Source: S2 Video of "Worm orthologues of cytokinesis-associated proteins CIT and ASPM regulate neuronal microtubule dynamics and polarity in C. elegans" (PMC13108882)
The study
The authors use the PLM touch (mechanosensory) neurons of living C. elegans to ask whether proteins known from cell division, including ASPM-1, have any role in the microtubules of differentiated neurons. PLM has a long axon-like anterior process and a short dendrite-like posterior process.

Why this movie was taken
It accompanies the localization experiments. A wild-type (WT) worm carries a transgene expressing two tagged proteins from the mec-4 promoter (touch neurons): GFP::ASPM-1 (green) and EBP-2::mCherry (magenta), a protein that binds growing microtubule plus ends. Overlap of the two colours looks white. The worm is immobilised with polystyrene beads on agarose and imaged on a point-scanning confocal (100x oil). One merged panel; the printed label marks the PLM anterior process. White arrows were added by the authors. Images were bleach corrected, background subtracted and binned. Captured at 1 frame per second, played at 7 per second; no clock is printed. Scale bar 10 µm.

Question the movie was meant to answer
Where is ASPM-1 in the living PLM anterior process relative to EBP-2, and does either signal move over time?

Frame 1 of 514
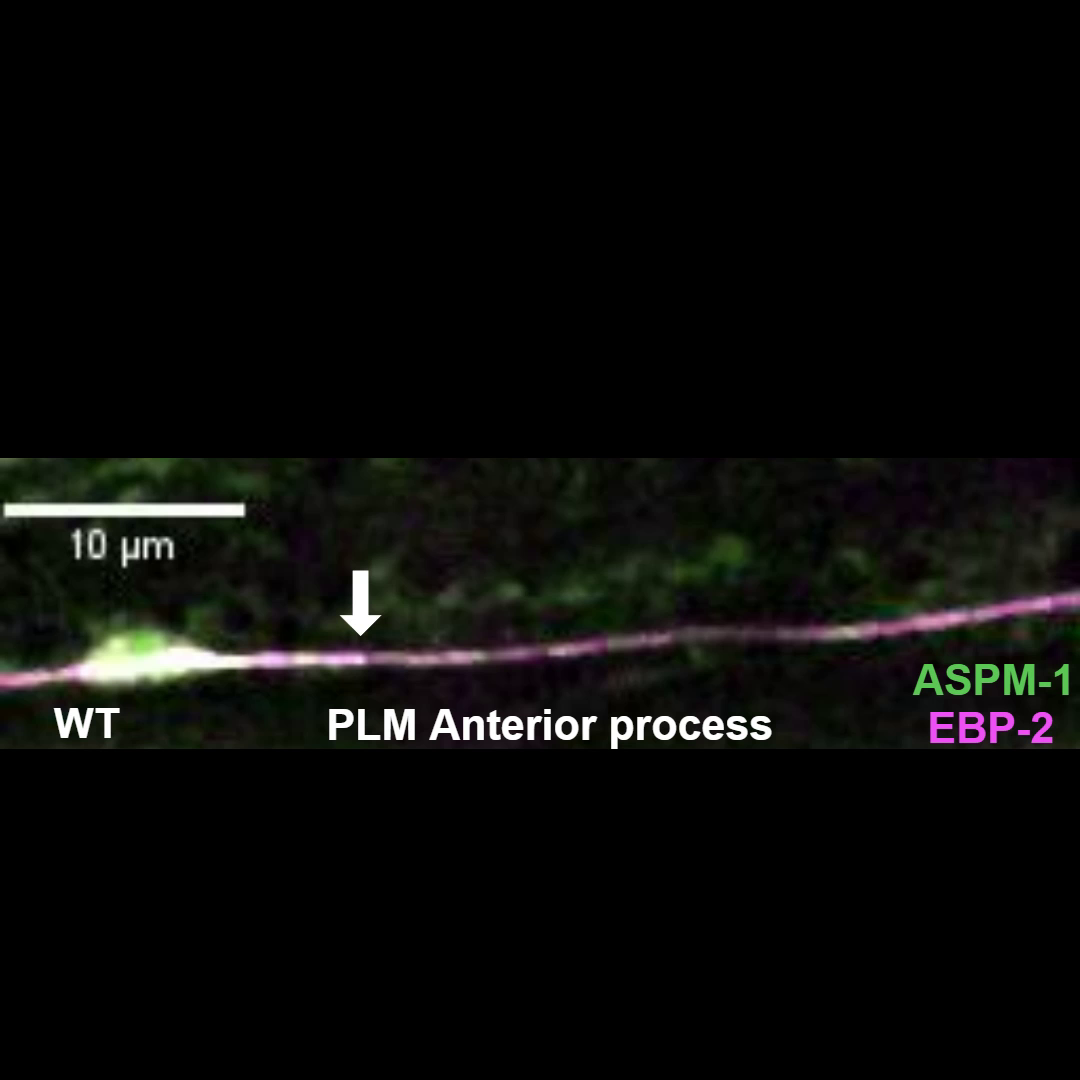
The system is a single PLM touch neuron in an intact worm. Its cell body supplies protein to a short posterior process and to the long anterior process, which runs toward the head. Both processes are packed with microtubules. Other work shows that these lie mostly plus-end-out in the anterior process and in mixed polarity in the posterior one. EBP-2 binds the fresh cap of a growing plus end, so a polymerising microtubule should appear as a travelling comet. ASPM-1 is known from spindle poles, where ASPM proteins associate with minus ends. This postmitotic neuron builds no spindle, so the movie asks whether ASPM-1 sits on its microtubules, and whether it stays put or moves with EBP-2.

At the start, both proteins fill the cell body, where the overlap is too bright to resolve structure. One rounded patch there holds ASPM-1 with little EBP-2, possibly the nucleus. Along the anterior process EBP-2 is nearly continuous, probably including an unbound pool, while ASPM-1 is uneven, overlapping it in short stretches separated by EBP-2-dominated ones, as near the arrow. Thus ASPM-1 does enter the process, but a single frame cannot tell anchored from moving protein. The faint GFP-channel haze outside the neuron is probably tissue autofluorescence, since mec-4 expression is restricted to touch neurons.

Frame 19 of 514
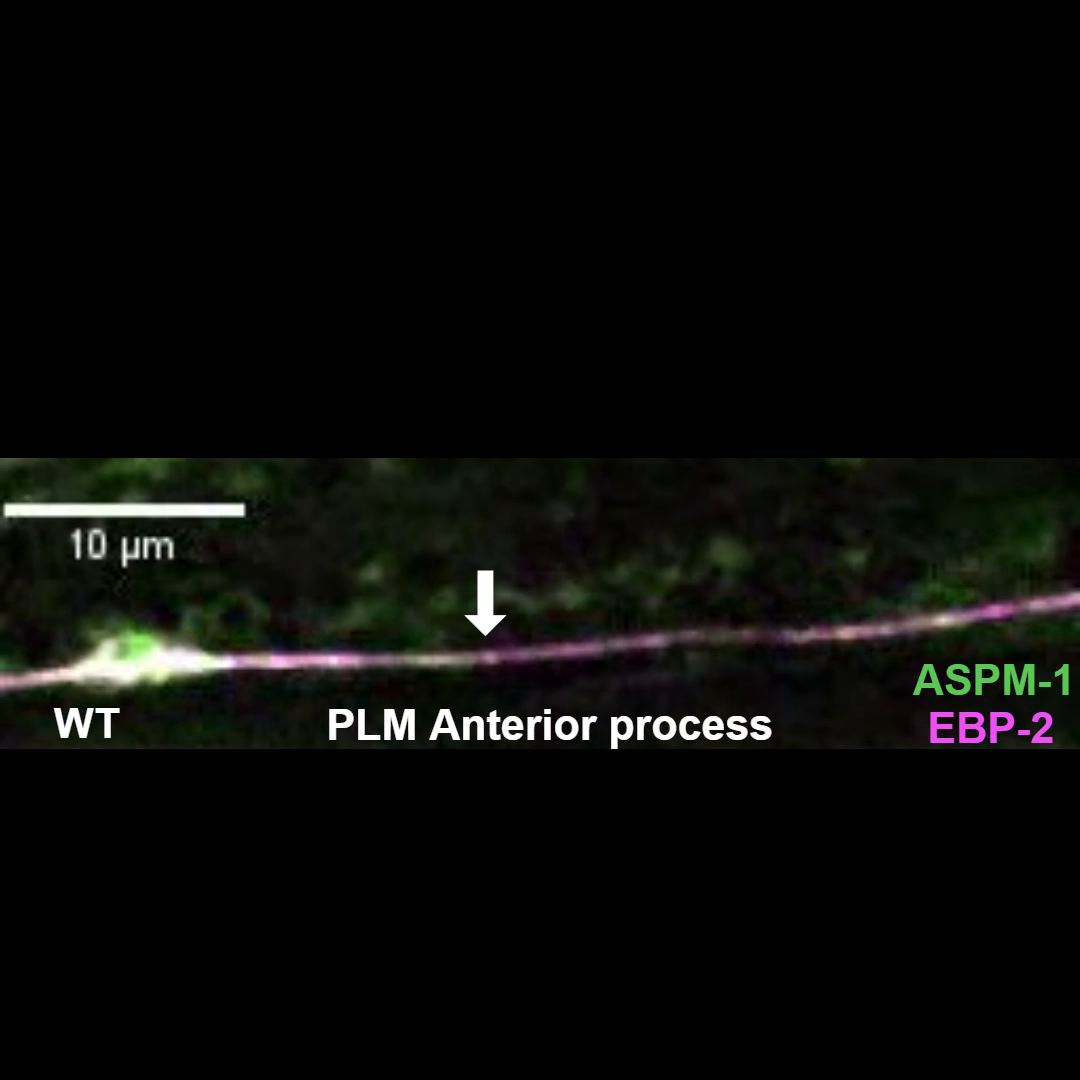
Over about 4 s, ASPM-1 and EBP-2 both keep most of their pattern along the anterior process. The bright stretch that ends abruptly at the first arrow holds both proteins, and it loses its sharp edge as both fade there. Beyond it, a patchy stretch about 8–11 µm along the process keeps ASPM-1 and EBP-2 together within about a micrometre. So EBP-2 is not visibly more mobile than ASPM-1 over this time. EBP-2 alone brightens for a second or two near the cell body and about 16 µm out, which could be brief binding to growing plus ends, or noise.

At the first arrow, the end of the overlap is followed by a faint ASPM-1 spot that lies about 0.7–0.9 µm farther out 2–3 s later, and the arrow steps outward with it. That is a plausible pace for plus-end growth, but EBP-2 is only weakly raised there and the spot is not seen again, so I would not call it a comet.

The arrow then jumps almost 5 µm within a second, far too fast for plus-end growth. It now marks a second overlap spot, about 11.5 µm out, and cannot be following the same particle.

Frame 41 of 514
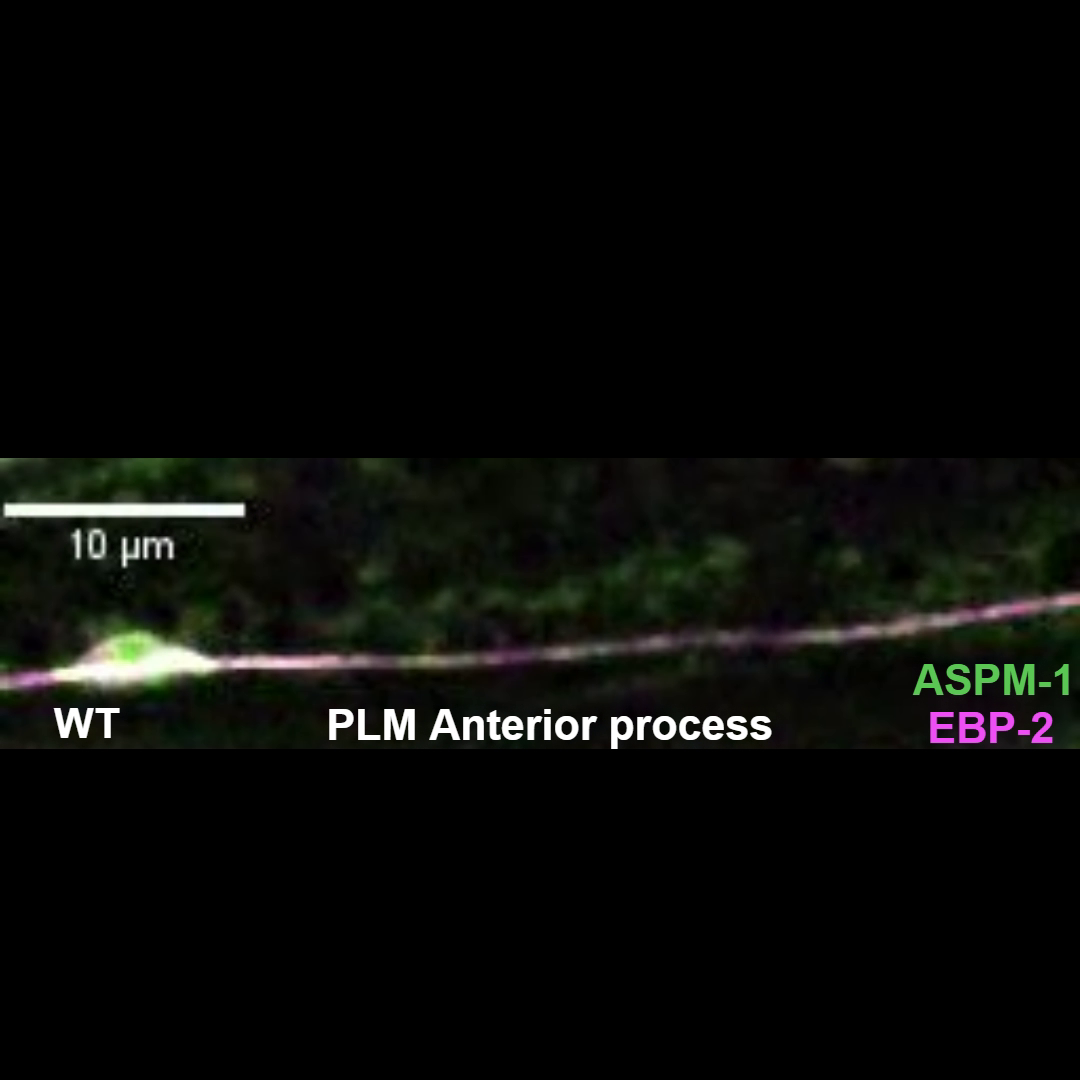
Over about 5 s, both ASPM-1 and EBP-2 keep returning to the same places on this part of the process. The ASPM-1-rich stretch on the cell-body side of the arrowed site persists, and a spot about 9–9.5 µm along the process carries both proteins for most of the interval. The arrowed overlap spot, about 11.5 µm out, brightens and dims but reappears at the same place within about 0.2 µm, even after the arrow is removed. It therefore behaves like a fixed site and not like a tip growing outward. Stable microtubules holding both proteins could explain this, as could a slightly thicker or better-focused part of the process, since the two signals rise and fall together there.

The grains inside these patches change from one second to the next without lasting into the next image, so most of that flicker is probably noise and not turnover. The strong EBP-2 patch nearer the cell body evens out, without an advancing edge that would give a direction.

The rounded ASPM-1-rich area in the cell body remains, so it is a lasting compartment, possibly the nucleus.

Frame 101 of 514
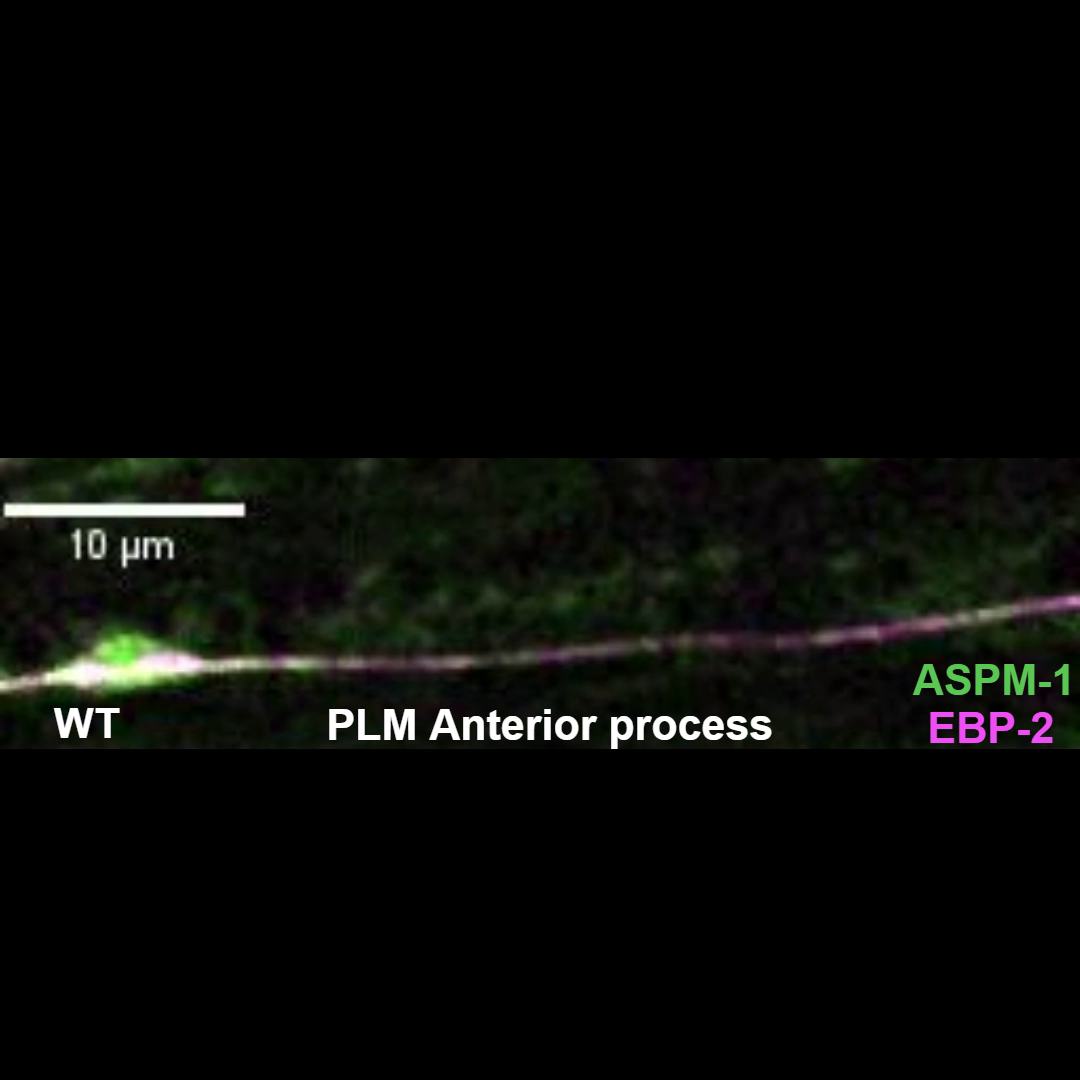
In the cell body, ASPM-1 occupies a lasting compartment that EBP-2 largely avoids, and over about 14 s that contrast sharpens. EBP-2 and overlap recede from the rim and shoulder around it. This fits a nucleus, since ASPM is nuclear in interphase human cells (PMC10047693). The sharpening need not be import: much of the cell body starts too bright for the display, so fading alone would let EBP-2 drop away first where it is scarce, while ASPM-1 still looks full.

In the anterior process, both proteins remain interspersed and EBP-2 loses some of its excess. EBP-2-rich spots appear about 5 µm from the cell body and much farther out early on. The nearer one is gone within a second or so, while the farther stretch stays enriched a little longer without travelling. Individual ASPM-1 grains change from image to image, but the broader ASPM-1 patches, including one about 10 µm out, stay where they were. No plus-end comet runs outward from the EBP-2-rich spots, even between images a second apart. In the short visible part of the posterior process, the initial EBP-2 excess gives way to overlap; faster fading of EBP-2 could do this.

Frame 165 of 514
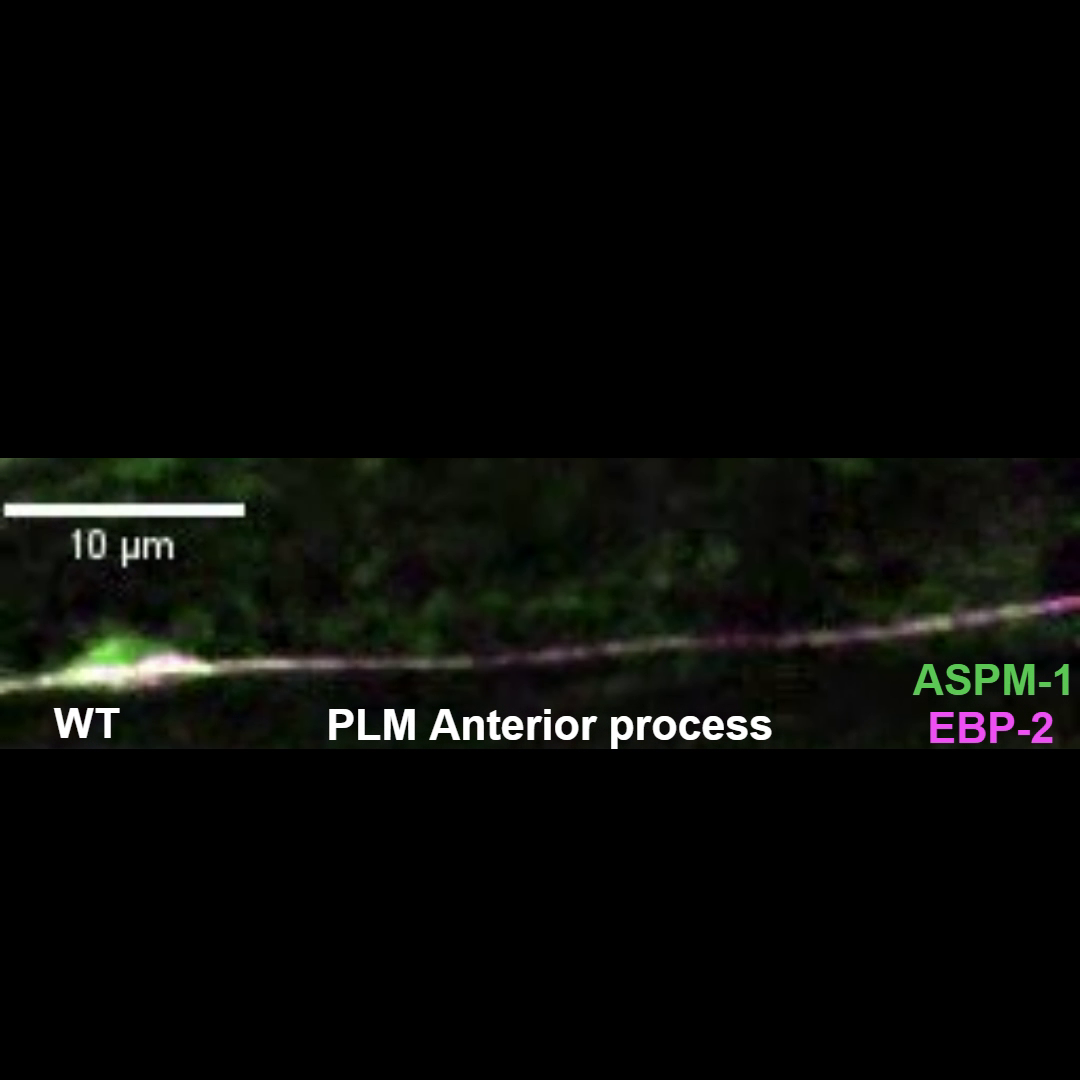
The neuron keeps the same arrangement for about another 15 s. ASPM-1 fills the rounded, EBP-2-poor compartment of the cell body, while both proteins crowd the cytoplasm beneath it and at the base of the anterior process. The compartment's outline flickers, but its contrast with the surroundings no longer grows, which argues against ongoing import and still fits a nucleus surrounded by cytoplasm.

In the anterior process, EBP-2 slowly loses ground to ASPM-1. Stretches in its middle and outer parts begin rich in EBP-2, break into short alternating patches with ASPM-1, and finish mostly as overlap, leaving EBP-2 excess in a few short gaps and at the far visible end. No patch advances. Nearly every part of the process drifts the same way while both signals dim, so EBP-2::mCherry probably fades faster than GFP::ASPM-1, and plus ends stopping growth need not be involved. The ASPM-1 patches about 10, 14 and 18 µm along the process stay in place, without evidence that ASPM-1 travels with growing plus ends.

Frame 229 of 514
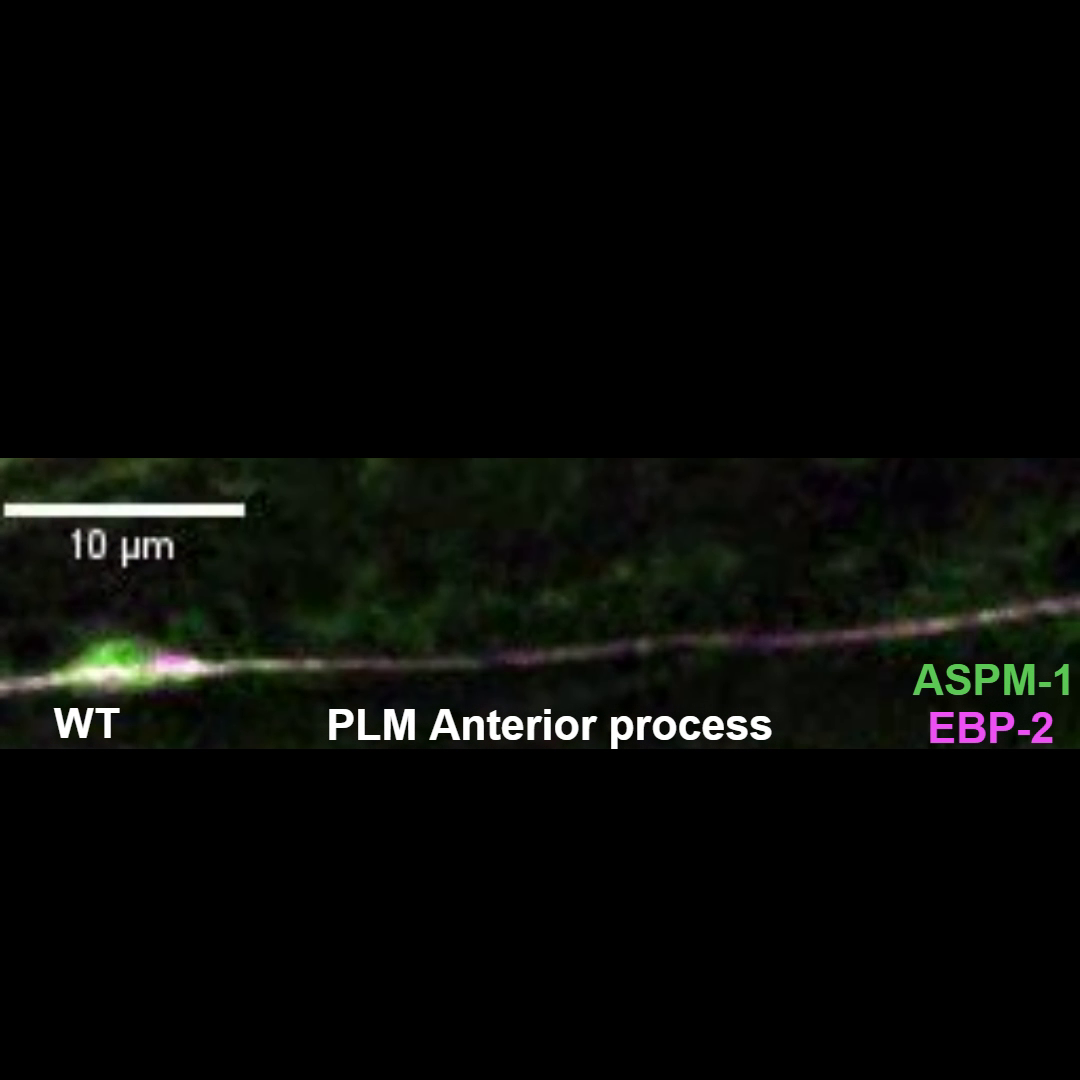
Over about 15 s, the neuron keeps ASPM-1 and EBP-2 in the same compartments, while the balance between them shifts within the cytoplasm. Beneath the rounded ASPM-1-rich compartment, EBP-2 excess appears early, then gives way to overlap. At the base of the anterior process, the EBP-2-rich patch fluctuates and is most distinct at the end, separated from the cytoplasm below the compartment by a narrow ASPM-1-richer gap. Its EBP-2 signal is not rising: both proteins dim there, ASPM-1 the more, and the patch emerges as the cell body stops being overexposed. An enrichment that was already present could therefore be coming into view, whether it is EBP-2 on plus ends near the entrance to the process or an unbound pool. The patch does not travel outward.

Along the anterior process, EBP-2-rich stretches come and go in the middle, and the excess at the far visible end is replaced by overlap, in step with the general fading of EBP-2. ASPM-1 remains interspersed in patches that hold their positions. Neither protein makes a trackable run between images taken a second apart, so lasting ASPM-1 sites are better supported than transport.

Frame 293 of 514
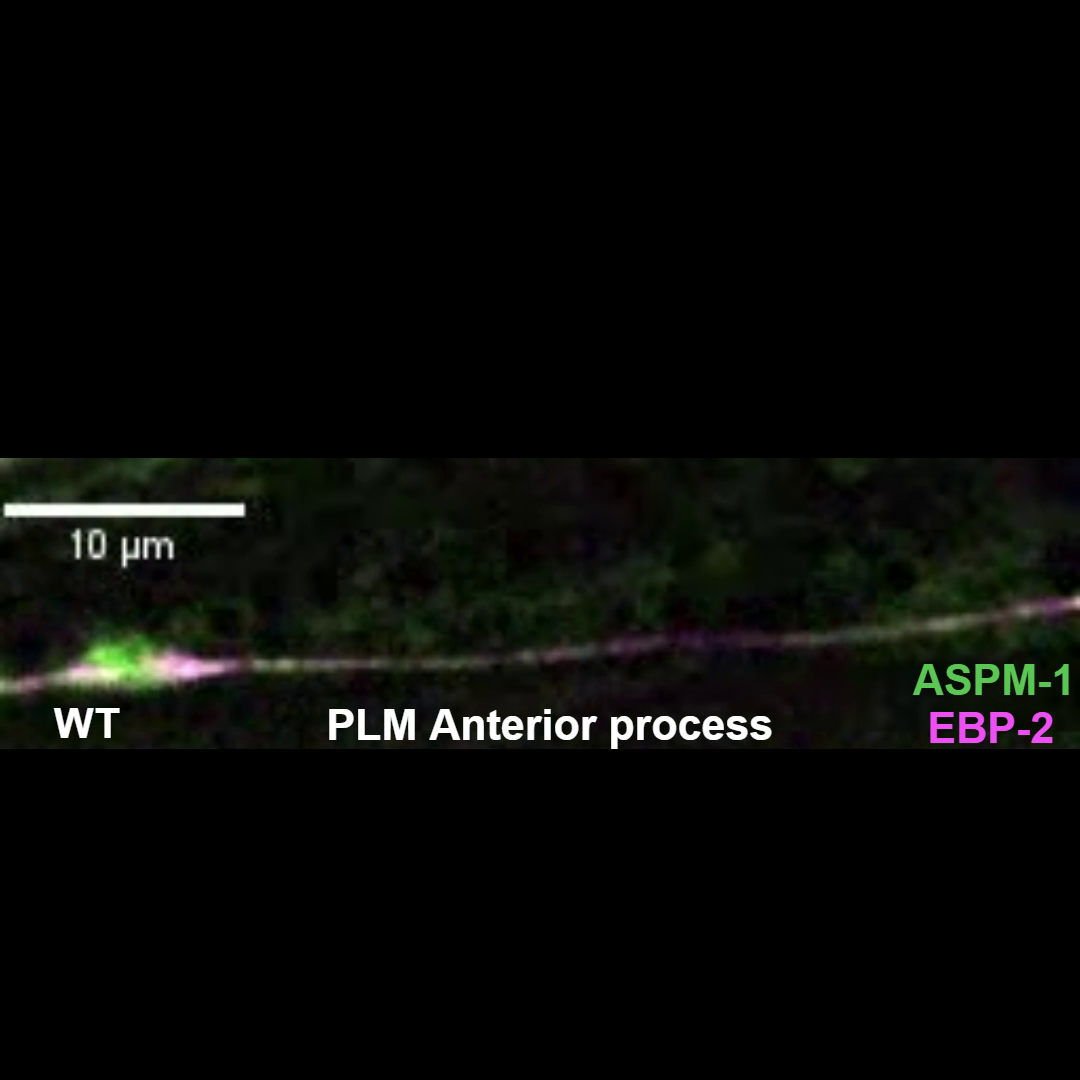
Over about 15 s, the neuron keeps both proteins in the same broad territories, but the boundary between them in the cell body shifts. ASPM-1 excess repeatedly extends from the rounded compartment to the opposite edge of the cell body, interrupting the overlap between the posterior side and the base of the anterior process. A nucleus remains likely for the rounded part, but the extension could be cytoplasmic ASPM-1 or nuclear signal sampled at a slightly different focus.

EBP-2 excess at the base of the anterior process becomes clearer, because ASPM-1 dims there faster than EBP-2. Late on, the excess reaches a micrometre or two into the process, most strongly in a single image, then mostly returns to overlap. Plus ends growing into the process could do this, but so could a shifting soluble pool or noise, and no comet separates from the patch. Farther out, EBP-2 excess recurs about 22 µm along the process instead of moving outward. This is also the dimmest stretch of the process, and has been from the start, so a little remaining EBP-2 signal there would look like excess. ASPM-1 remains interspersed along the process, with no traceable run.

